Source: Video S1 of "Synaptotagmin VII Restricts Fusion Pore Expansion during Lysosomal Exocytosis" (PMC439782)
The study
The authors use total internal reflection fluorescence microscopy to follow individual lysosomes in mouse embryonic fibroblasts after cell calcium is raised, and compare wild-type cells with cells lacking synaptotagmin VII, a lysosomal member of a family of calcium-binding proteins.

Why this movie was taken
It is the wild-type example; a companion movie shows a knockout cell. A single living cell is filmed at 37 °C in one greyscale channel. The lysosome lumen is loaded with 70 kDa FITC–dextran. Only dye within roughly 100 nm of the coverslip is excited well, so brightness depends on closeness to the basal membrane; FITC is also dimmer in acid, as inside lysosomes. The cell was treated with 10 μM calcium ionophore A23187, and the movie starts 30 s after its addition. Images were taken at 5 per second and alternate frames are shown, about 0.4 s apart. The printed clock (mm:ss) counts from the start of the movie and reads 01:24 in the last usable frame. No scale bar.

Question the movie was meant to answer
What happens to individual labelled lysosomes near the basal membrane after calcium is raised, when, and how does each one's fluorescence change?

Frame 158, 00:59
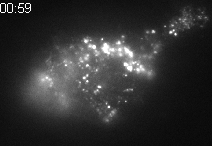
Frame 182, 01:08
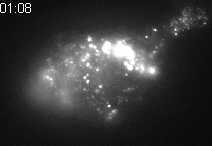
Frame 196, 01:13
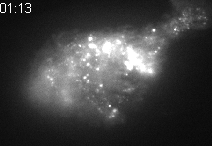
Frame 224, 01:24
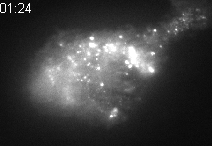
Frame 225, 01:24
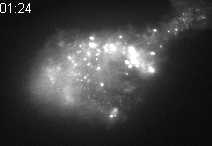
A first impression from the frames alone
Late diffuse dye fills the whole cell outline, out to a sharp-edged sheet beside the lobe, and stays. Seen: before about 01:05 the narrow stretch and the area beside the lobe are dark between spots. A faint signal with a straight edge appears beside the lobe from about 01:07-01:08, strengthens by 01:12 and is still present at 01:24. It lies far from the upper-body flares and outlasts their halos, which clear in about 2 s. Inference: a second, slow-clearing compartment has received dye. This could be dextran held in a tight gap under a thin lamella, cytosol loaded by ruptured lysosomes, or lit-up dye in a neighbouring cell. The rupture option matters most, because some late 'exocytosis' would then be lysosome damage caused by ionophore.

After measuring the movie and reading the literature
Late lysosome dye spreads through one cell
In one normal cell, about 100 s after a calcium ionophore was added, dye loaded into lysosomes spread within 1-2 s through a narrow neck into a thin, sharp-edged sheet and stayed there, which may mean that some lysosomes emptied into the cell rather than outside it, although no test here proves it.

Inside versus outside the cell cannot be settled with these movies: there is no damage marker, quencher, membrane dye or scale. The one substitute, a nucleus left dark, came out against my reading in the wild-type cell. Its central patch brightened from 65 to 98, more than its surroundings, though the patch may not be the nucleus.

What is solid is one event in one cell. Lysosomes held 70 kDa FITC-dextran; a fused lysosome should flash and its dye wash away. At 01:11-01:13, about 101 s after ionophore, the thin sheet round the far lobe gained 14 grey levels in contrast; none of 167 earlier windows gained more than 2.6. It is not glare: an earlier flare raised the body by 8.3 levels but the sheet by 0.7, and a scatter model misses by 12-21 standard deviations. Dye reached the neck at frame 188.6, the near sheet at 189.9 and the far sheet at 190.4-190.8. Edges did not move, lobe spots dimmed, and 91-98% of the step remained at the end, no faster a loss than bleaching. The first reader overstated two things: the sheet was faintly visible from the start, and the upper-left and top outline brightened gradually, not in a late step.

So dye entered a compartment that drains slowly. Cytosol loaded by leaking lysosomes is the best account, at about 55%. The knockout movie gives partial support: haze surrounds a darker disc in 8 of 8 sectors and reaches a strip nearly free of lysosomes. Yet that haze clears in 5-10 s, so the persistent form repeats in 0 of 1 other movie. Spread is also rather fast for large dextran in cytosol unless the camera was unbinned. Dye trapped beneath the cell (25%) or smaller dye (13%) remain open. Rupture itself is inferred; no lysosome is seen to break inward.

The paper does not describe or plot this. All five figures and both tables were opened; they follow single vesicles. Its main genotype result also appears with thrombin and bombesin, so I make no claim against it. The nearest paper opened shows calcium-dependent endolysosomal leak in ATP-treated macrophages. What may be new is only the seconds-long spread in one ionophore-treated fibroblast. A bath quencher plus galectin-3 reporter would decide.

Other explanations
(a) Exocytosed dye held in the gap under the cell, about 25%. For: exocytosis is real and, per the paper, peaks by 110 s, the time of this step; fast spread fits dye in water; the central patch brightens; Video S2 haze clears. Against: flat for over 10 s while the neck overshoots and falls (about 1.35 -> 1.0 of plateau); sharp outer edges; 8 of 8 sectors round the Video S2 disc exceed it. Continuous resupply is not excluded.
(b) Smaller dye fragments in cytosol, or passed to a neighbour, about 13%. For: fast spread, the sheet leaves the frame so its owner is unproven, and no nuclear sparing in the wild-type cell. Against: the disc stays darker in Video S2.
(c) Flattening, lift-off or height change, about 5%. For: lift-off is stated at 1-3 min, and the slow rise of the left and top outline could be this. Against, for the sheet: fixed edges, lobe spots dim, delay along the neck.
(d) Scatter, scaling or camera artefact, about 2%. For: glass near the body does brighten by about 3 levels. Against: model misses by 12-21 SD, far glass constant.

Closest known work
Nearest opened: PMC8863609 (passages opened): ATP through P2X7 makes Lucifer Yellow-loaded endolysosomes leak in macrophages, blocked by EGTA or BAPTA. Same: calcium-dependent endolysosomal leak of a lumenal dye. Different: receptor, cell type, small dye, 10 min scale, no ionophore, no spread followed within seconds. PMC439782 (source, opened): same movies, exocytosis only. PMC439008 (synopsis, opened): exocytosis only. PMC4043491 (opened by keyword, no matching passage): lysosome rupture and necrosis by LLOMe, per its abstract. PMC5408381, PMC10486274 and PMC7224388 (listings only): calcium-calpain-cathepsin axis, or LLOMe damage. Left as possibly new: a timed, seconds-scale spread of dextran dye in 1 ionophore-treated fibroblast. Nine searches found no such description; older papers outside the open collection were not covered.

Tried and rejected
Scatter: rejected by regression and the f182 flare. Display rescaling: far glass constant. Chance drift: 0 of 167 earlier windows reached the step. Height change: not favoured for the sheet. Onset at 01:07-01:08: corrected to 01:11-01:13. Nuclear sparing in the wild-type cell: tested, not found. Sorting flares into inward and outward by what they leave behind: failed, because early flares at f29, f74 and f138 also leave about 9-12 levels. Diffusion coefficient as a discriminator: failed, no scale and a 7-fold fit range. My earlier suggestion that damage might explain part of the knockout difference is withdrawn: the same difference is reported with thrombin and bombesin.

